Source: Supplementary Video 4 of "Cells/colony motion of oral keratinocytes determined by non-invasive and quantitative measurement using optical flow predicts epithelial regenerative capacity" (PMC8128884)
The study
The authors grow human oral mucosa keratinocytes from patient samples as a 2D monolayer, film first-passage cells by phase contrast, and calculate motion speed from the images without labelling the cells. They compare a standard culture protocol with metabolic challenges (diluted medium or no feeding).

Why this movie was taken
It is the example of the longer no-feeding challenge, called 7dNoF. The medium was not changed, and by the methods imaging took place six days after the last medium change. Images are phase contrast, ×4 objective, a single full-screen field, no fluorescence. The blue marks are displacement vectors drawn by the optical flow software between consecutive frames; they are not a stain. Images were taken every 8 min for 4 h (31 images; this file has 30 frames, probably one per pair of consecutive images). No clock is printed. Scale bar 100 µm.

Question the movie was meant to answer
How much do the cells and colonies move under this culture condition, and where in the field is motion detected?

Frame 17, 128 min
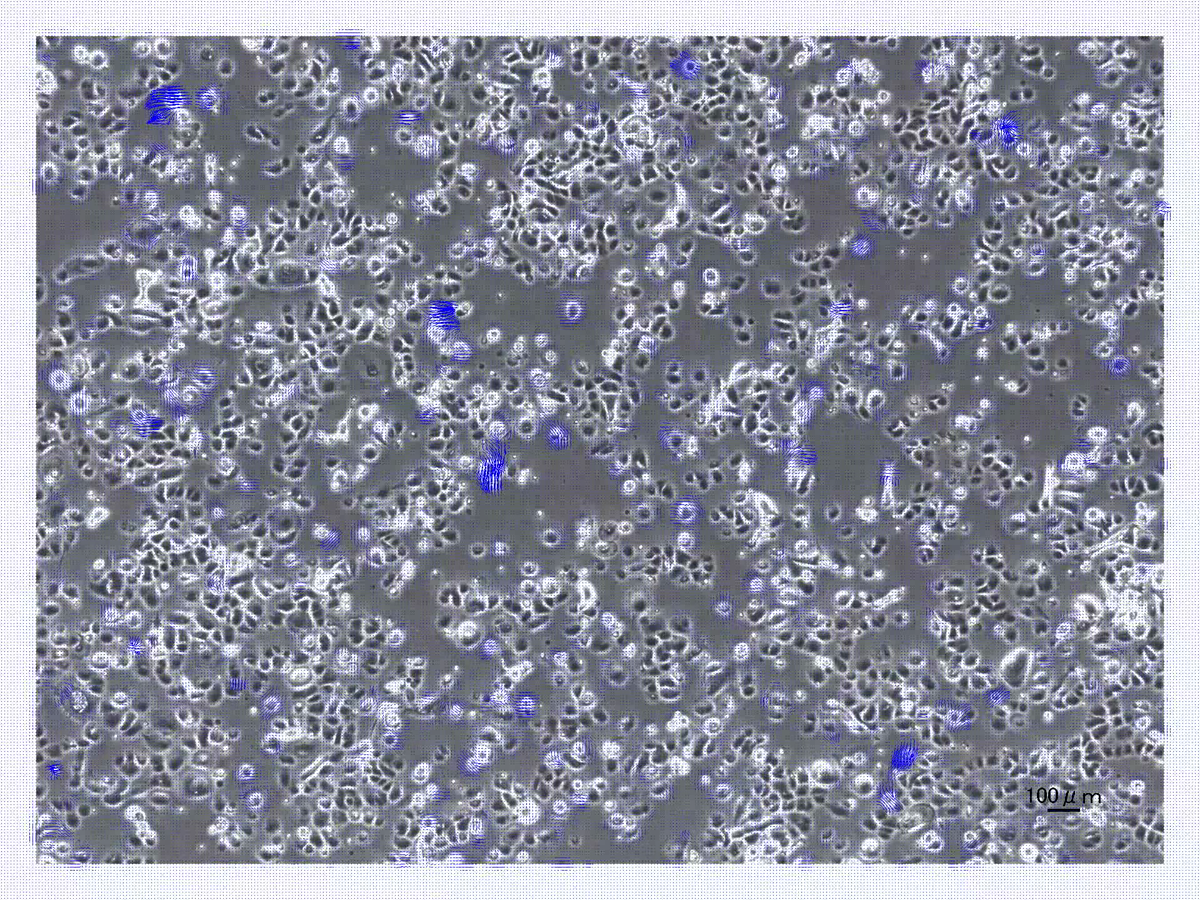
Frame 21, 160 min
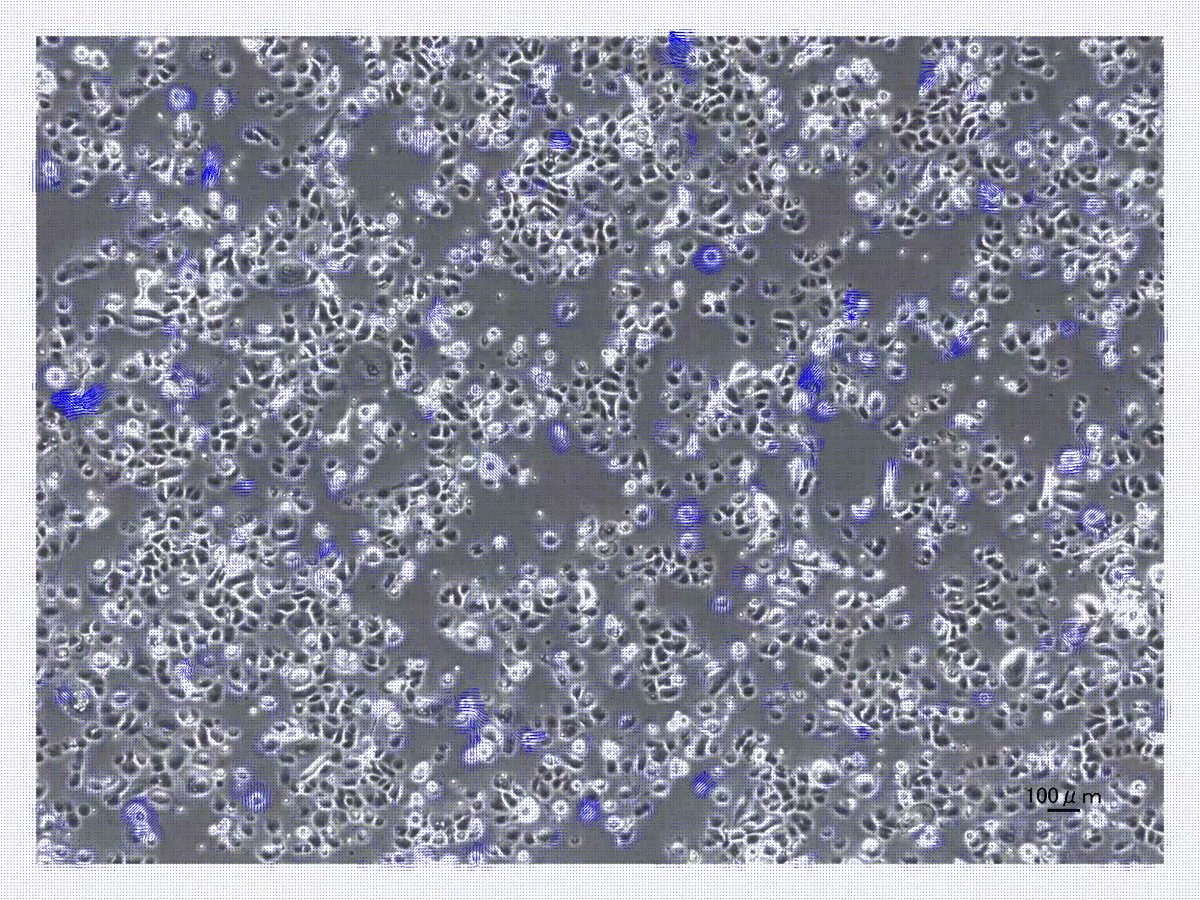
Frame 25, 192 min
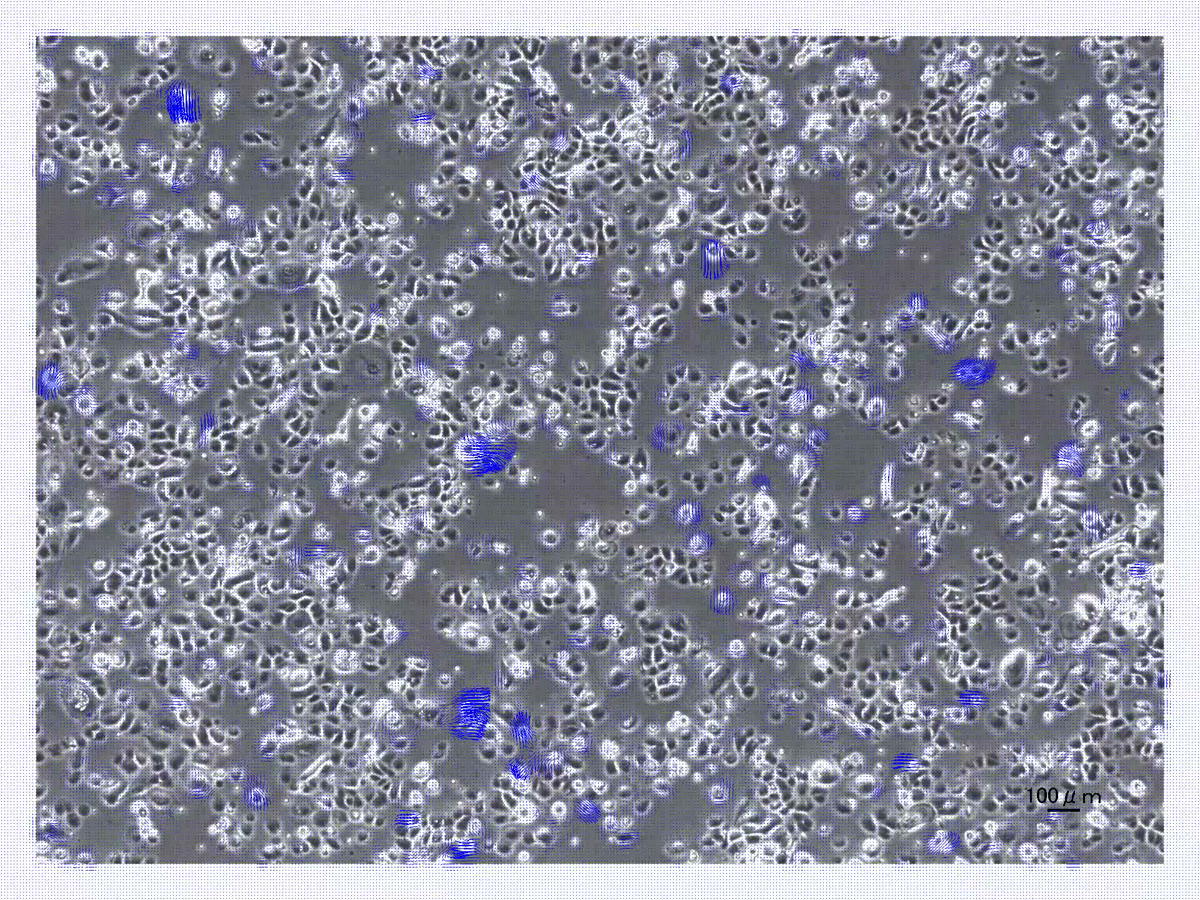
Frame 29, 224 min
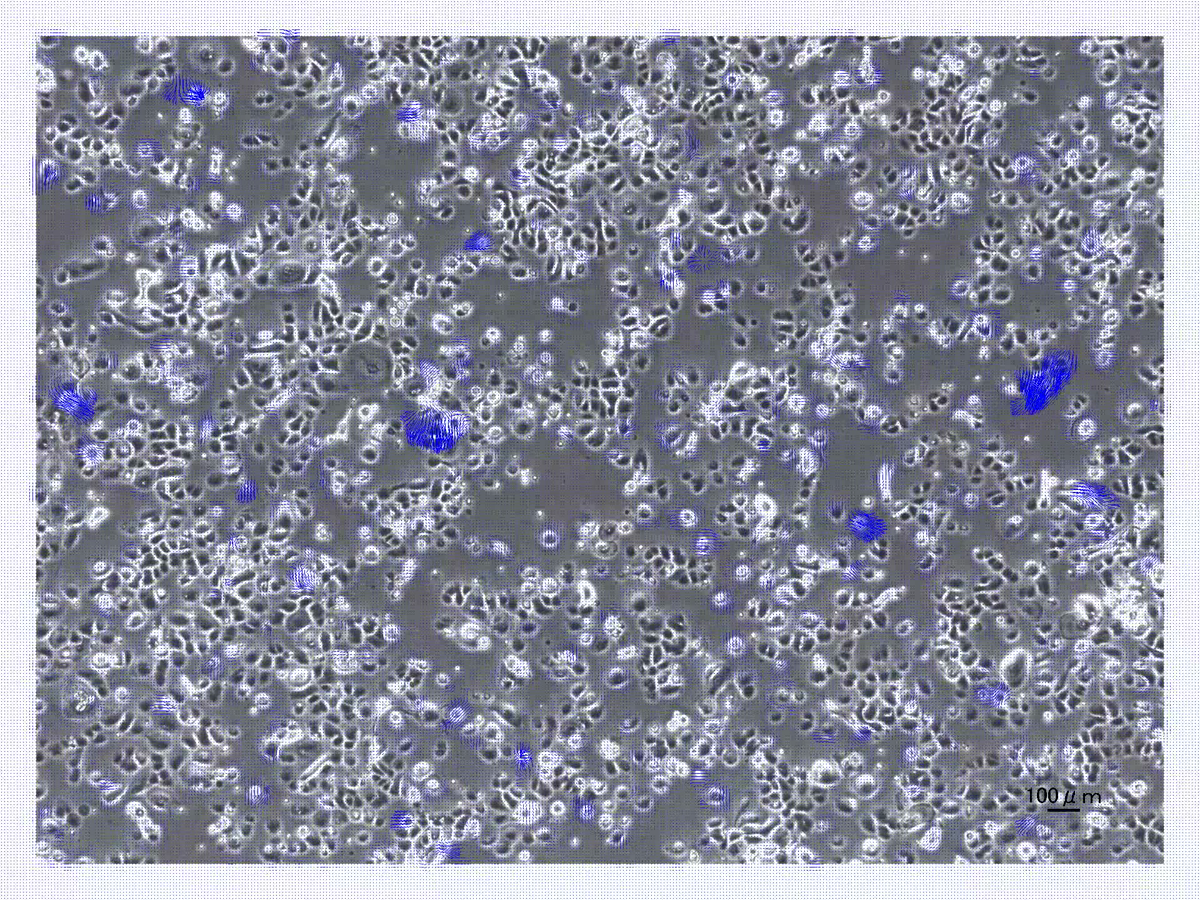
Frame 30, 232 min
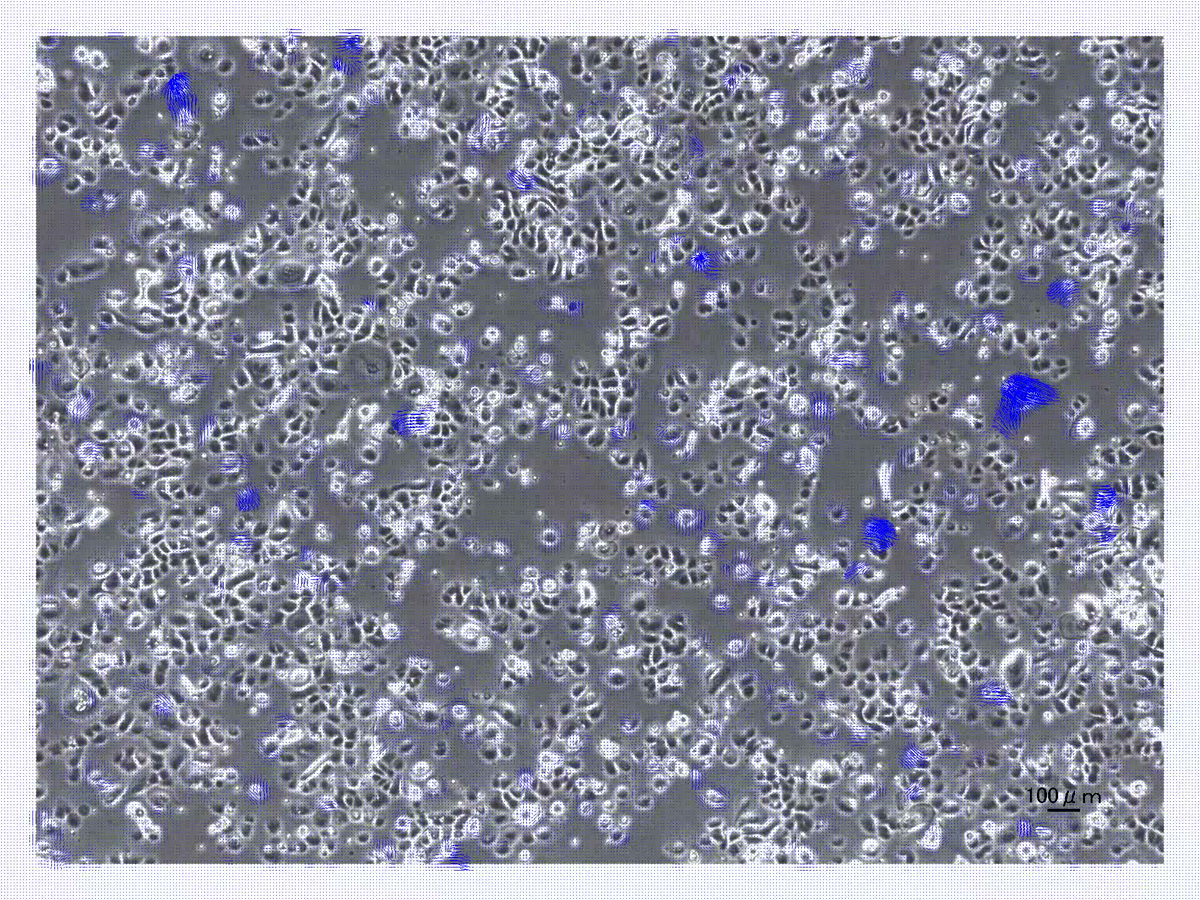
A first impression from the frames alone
A large rounded cell appears to gain a pale, smooth-rimmed balloon late in the movie. In the close-ups a pale circular outline lies against the lower-left side of this cell from about 184 min, with weak vectors as it appears, and it is still there at 232 min. It is not evident in the earlier close-ups. In dying cells generally, loss of cortex-membrane attachment or osmotic control can raise a large, low-density membrane balloon (secondary necrosis, pyroptosis or oncosis). If that applies here, this is a timed death-like event in a culture whose rounded cells could not otherwise be called dying or merely loose. A pale cell or vesicle drifting into contact is the main alternative. The cell identity and the ballooning are inferred.

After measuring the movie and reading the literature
A pale "balloon" was there all along
The pale balloon that seems to sprout from one large cell late in the movie is already there at the start, at the same place and nearly the same size; a smaller bright cell crawls across it, hides it and moves off.

Two tests cannot be run: no vector-free copy of this field is among the movies, and no viability or differentiation stain was used. What the pale body is, and whether it is alive, stays untested. One weak result comes first too: the left arc of the rim alone does not match its late shape in frames 1-3, where 5-13% of field positions score as high.

The first reader saw a pale balloon appear beside a very large bright cell at about 184 min and suggested a timed death-like event. The body is real, but it was already there. Its interior, with a darker central spot, matches the late image in 8 of 8 of the first frames (r = 0.63-0.82), always best at zero shift, and at most 0.09% of the field does as well. The upper-left rim passes the 99.9th percentile in 5 of 5 of the first frames, but not in frames 6 and 7. Median left, top and bottom edges at start and end agree within about 1 px, and height is 25.2 against 26.3 px, about 80 um. Other measures are less clean: the lower rim match varies, whole-body correlation is 0.31-0.62, and the top arc sits 1-2 px lower early. These allow a small shift or change of edge, but not a body that first forms late.

In between, a smaller bright cell crawls from the left over that position at about frames 10-24, net 162 um (hand-seeded). Interior correlation falls as it crosses and is restored at frame 25. The late appearance is an uncovering.

The edge may also have moved. In frames 17-20 the upper-left corner looks uncovered but has no rim, and the rim is back by frames 22-25. Vectors and halo lie over this region and automatic tracking failed, so indentation and recovery is only a suggestion from one cell.

A large flat cell, or the spread part of the bright cell, is the likeliest identity (inference). Hand-picked crops show large flat pale cells in 3 of 5 other movies. The nearest opened paper, PMC3441704, reports unfed keratinocytes flattening and turning grey. A stable old ghost remains possible.

The source text read, including Methods and the supplement's text, and Figs 1 and 3-8 do not report this body. Fig. 4D shows the first frame without resolving it. Nothing firm is left as new: an occlusion artefact of low interest.

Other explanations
1. Balloon first forming at about 184 min: about 2%. The same interior is present in 8 of 8 early frames and start/end height differs by about 1 px. 2. Object arriving at full size: about 1%; it is in place in f1. 3. Old stable bleb or dead-cell ghost as the identity, compatible with covering: about 15%; needs a viability stain, which was not done. 4. Edge pushed in or retracted and then re-extended, in addition to covering: about 45%; suggested by f17-24 and by the weak left-arc match, but vectors and halo confound it and tracking failed. 5. Focus or display change: about 2%; the bright neighbour keeps r = 0.86-1.0.

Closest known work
PMC3441704 (passages opened): oral and epidermal keratinocytes in EpiLife flatten and become granular and "gray" when left 48 h without feeding, and less-fed cultures have larger cells. Same: underfed keratinocytes and a flat grey look. Different: no cell crossing another; identity in our movie is inferred. Left as new: nothing firm. PMC10392064 (passages opened): oral keratinocyte motility; nothing similar in the passages. PMC5847236 (abstract only): model of cells shoving neighbours, relevant only to indentation. PMC12384366 and PMC4480731 (abstracts only): membrane changes and bubbles in dying cells; not matched.

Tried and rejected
Template matching with a within-frame null, first for the rim and then for left arc, interior, top arc and whole body separately; edge positions; drift; radial profiles and kymographs. The edge tracker failed in f13-24 and erred in f4 and f6-12. Rejected: new growth, arrival, focus change. Not possible here: the same field without vectors, or any viability or differentiation stain.

